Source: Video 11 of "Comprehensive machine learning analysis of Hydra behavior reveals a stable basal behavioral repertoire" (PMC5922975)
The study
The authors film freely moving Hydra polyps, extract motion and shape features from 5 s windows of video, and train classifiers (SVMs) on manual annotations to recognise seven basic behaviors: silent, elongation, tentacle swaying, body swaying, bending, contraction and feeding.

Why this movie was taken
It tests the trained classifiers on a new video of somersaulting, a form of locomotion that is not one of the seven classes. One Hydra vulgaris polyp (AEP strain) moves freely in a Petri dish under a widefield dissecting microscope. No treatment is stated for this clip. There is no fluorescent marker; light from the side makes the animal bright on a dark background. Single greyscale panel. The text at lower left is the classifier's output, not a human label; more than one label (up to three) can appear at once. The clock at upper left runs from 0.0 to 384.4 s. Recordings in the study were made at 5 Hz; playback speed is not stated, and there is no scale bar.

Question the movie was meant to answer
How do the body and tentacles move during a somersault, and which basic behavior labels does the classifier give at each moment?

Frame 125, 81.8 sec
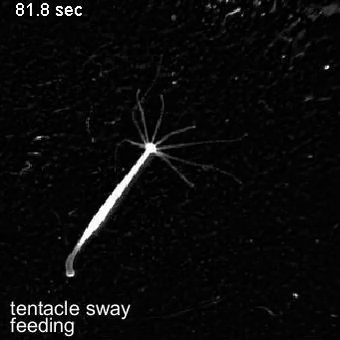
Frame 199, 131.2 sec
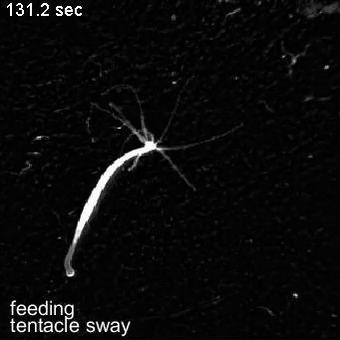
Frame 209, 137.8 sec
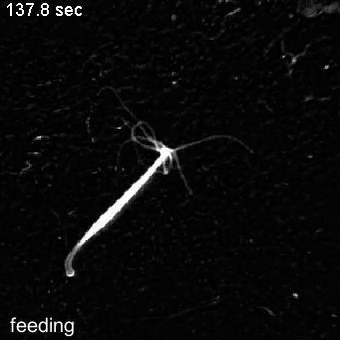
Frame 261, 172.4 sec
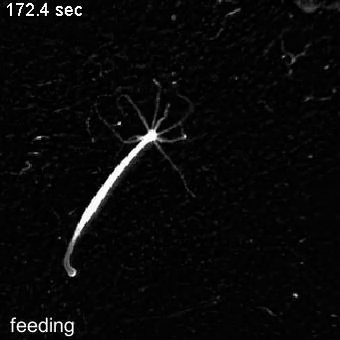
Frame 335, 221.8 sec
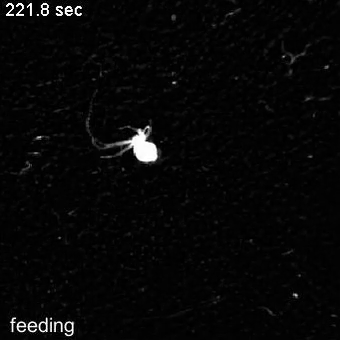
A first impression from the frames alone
The repeated arches and sudden reversals look like buckling and snap-through of a column held at both ends. Seen: from about 98 to 197 s the column arches, straightens and reverses. It is strongly arched at 131.2 s, straight at 137.8 s, bowed the other way at 141.8 s, bowed back by 172 s, reversed again at 185.8 s and most arched at 197.2 s. The notes measured two reversals within about 1 s, and a path length that rose only 5-7%. Inference: the notes invoke alternating muscle shortening on opposite flanks. A tube that lengthens slightly while foot and tentacles limit its ends could instead buckle passively and snap between two curved states. Elastic energy stored this way might help free the foot. Established: published work reports stiffness differences along the Hydra column that aid somersaulting, so an elastic contribution is plausible.

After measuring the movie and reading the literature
A tethered Hydra bows back and forth
In one film, a Hydra preparing to somersault, held at its foot and loosely held at its head, bowed from side to side about every 5-9 seconds; this fits ordinary swaying with the head held in place, but the film cannot say whether muscle or passive springiness drove the bowing.

What is missing comes first: this film has no muscle signal, one viewing direction, and no stretch in which the head was clearly free. It can show how the column moved, but not what moved it. Everything below is one animal and one episode.

The reader saw the column of a Hydra about to somersault arch one way and the other, and suggested buckling and snap-through. The arching is real. The traced midline gives ten main extremes from 127 to 198 s, between -27 and +13 px on a column about 160 px long, and eight crossings of the straight shape. Large arches start at 127 s, not 98 s, and fast flips take 2-3 s at 0.67 s per frame.

The reader was right that the head is restrained. In 6 of 8 flips it moved at most about 4 px while the column crossed over; in 2 of 8 it jumped about 20 px as tentacle hold changed, and at frame 279 a tether visibly let go. A lower-right tentacle tip stayed near one place for most of frames 192-278, but not throughout frames 172-192.

The evidence on buckling is mixed. Against it, arc length rose in the 2 s before only 2 of 8 flips; three flips were slow; and five of five middle swings were no more than 1.6 times as fast as a smooth sine of the same size. For it, arc length grew as the arch formed in 4 of 10 arches, led the bow slightly over the whole period, and the last flip was 2.2 times sine speed; three of the five middle swings were a little sharper than most early ones. Apparent lengthening could also be rotation out of the plane.

The reading I prefer, at about one in two, is ordinary alternating bending that appears as arches because the head is held. A small alternation with a similar half-period (about 7 s) and similar curvature layout was present at 0-50 s, when there was almost no excess length. But the rhythm is irregular, a tentacle was still then too, and the tip was steady at frames 140-172 without large arches, so holding alone does not explain their start. Snap-through remains at about one in five.

The foot came away while the column was already shortening, so elastic release is unsupported. Video 7, the one other somersault opened, has no such arches. The source names body swaying as an early step and its Figure 3e marks it about once in this period. PMC11449437 already describes swaying before the tumble. The deciding test is calcium imaging of both flanks at full frame rate with two views, head held and free.

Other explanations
1. Buckling with snap-through: about 0.2 (raised from 0.12). For: both ends held; head nearly still in 6 of 8 flips; one smooth arch (first mode dominant); the lengthening and lead listed above. Against: no length rise before 6 of 8 flips; end spacing not fixed (chord 1.4-3.6 px longer at crossing than 2 s after in 4 of 6 flips from 139 to 169 s); 3 of 8 flips are slow (5-6 px/s at 160, 166 and 169 s); near-straight shapes are common. Excess length tracks bow squared (r 0.88), but geometry forces this.

2. Tethers letting go or pulling: about 0.15 as main driver; likely for 2 of 8 flips (139, 185 s): head jumps, tentacle motion at the 96th and 98th percentile, and the lower-right tether gone at frame 279. Tentacle motion was also high in the frames just before 221 and 232 (91st-97th percentile), which counts for it. Against: low or ordinary at 242, 255 and 291; overall correlation 0.36 with no lead.

3. A constant arch rotating out of the picture plane: about 0.1. Changing apparent length with bow would fit; not testable with one view.

4. Artefact: under 0.02. A mixture not listed: about 0.03.

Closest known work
Nearest opened: PMC11449437, which says Hydra anchors its foot and sways its body column, head and tentacles before tumbling (citing Naik 2020; Yamamoto and Yuste 2023). Same behaviour; left as new: a frame-by-frame measure, in one animal, of reversing arches with the head held.
PMC5922975 (source, opened): names body swaying within somersaults; no mechanics.
PMC7452734 (opened): muscle calcium imaging; passages read concern whole-body contraction, not one-sided bending.
PMC13004499 (opened): cites Hym-248 driving somersaults; no mechanics.
Naik et al. 2020 and Yamamoto and Yuste 2023 were not found by search and not read, so newness is unproven. No Hydra buckling paper surfaced.

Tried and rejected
Excess length against bow squared: forced by geometry. Tentacle motion as trigger: no lead, and body motion leaks into it. Second bending mode: 1-3 px throughout, not diagnostic. Elastic foot release: no support in the one release seen; at frame 301 arc length is already falling (170 to 163 px) with the foot in place, and the foot lifts at 302-303. Stored tension cannot be measured.

Withdrawn from my first version: that the early sway was a free-head control; that the tip stayed put throughout frames 140-278; that chord shortening was the general source of the arch (I had quoted three favourable cases; the chord lengthened in 4 of 10).

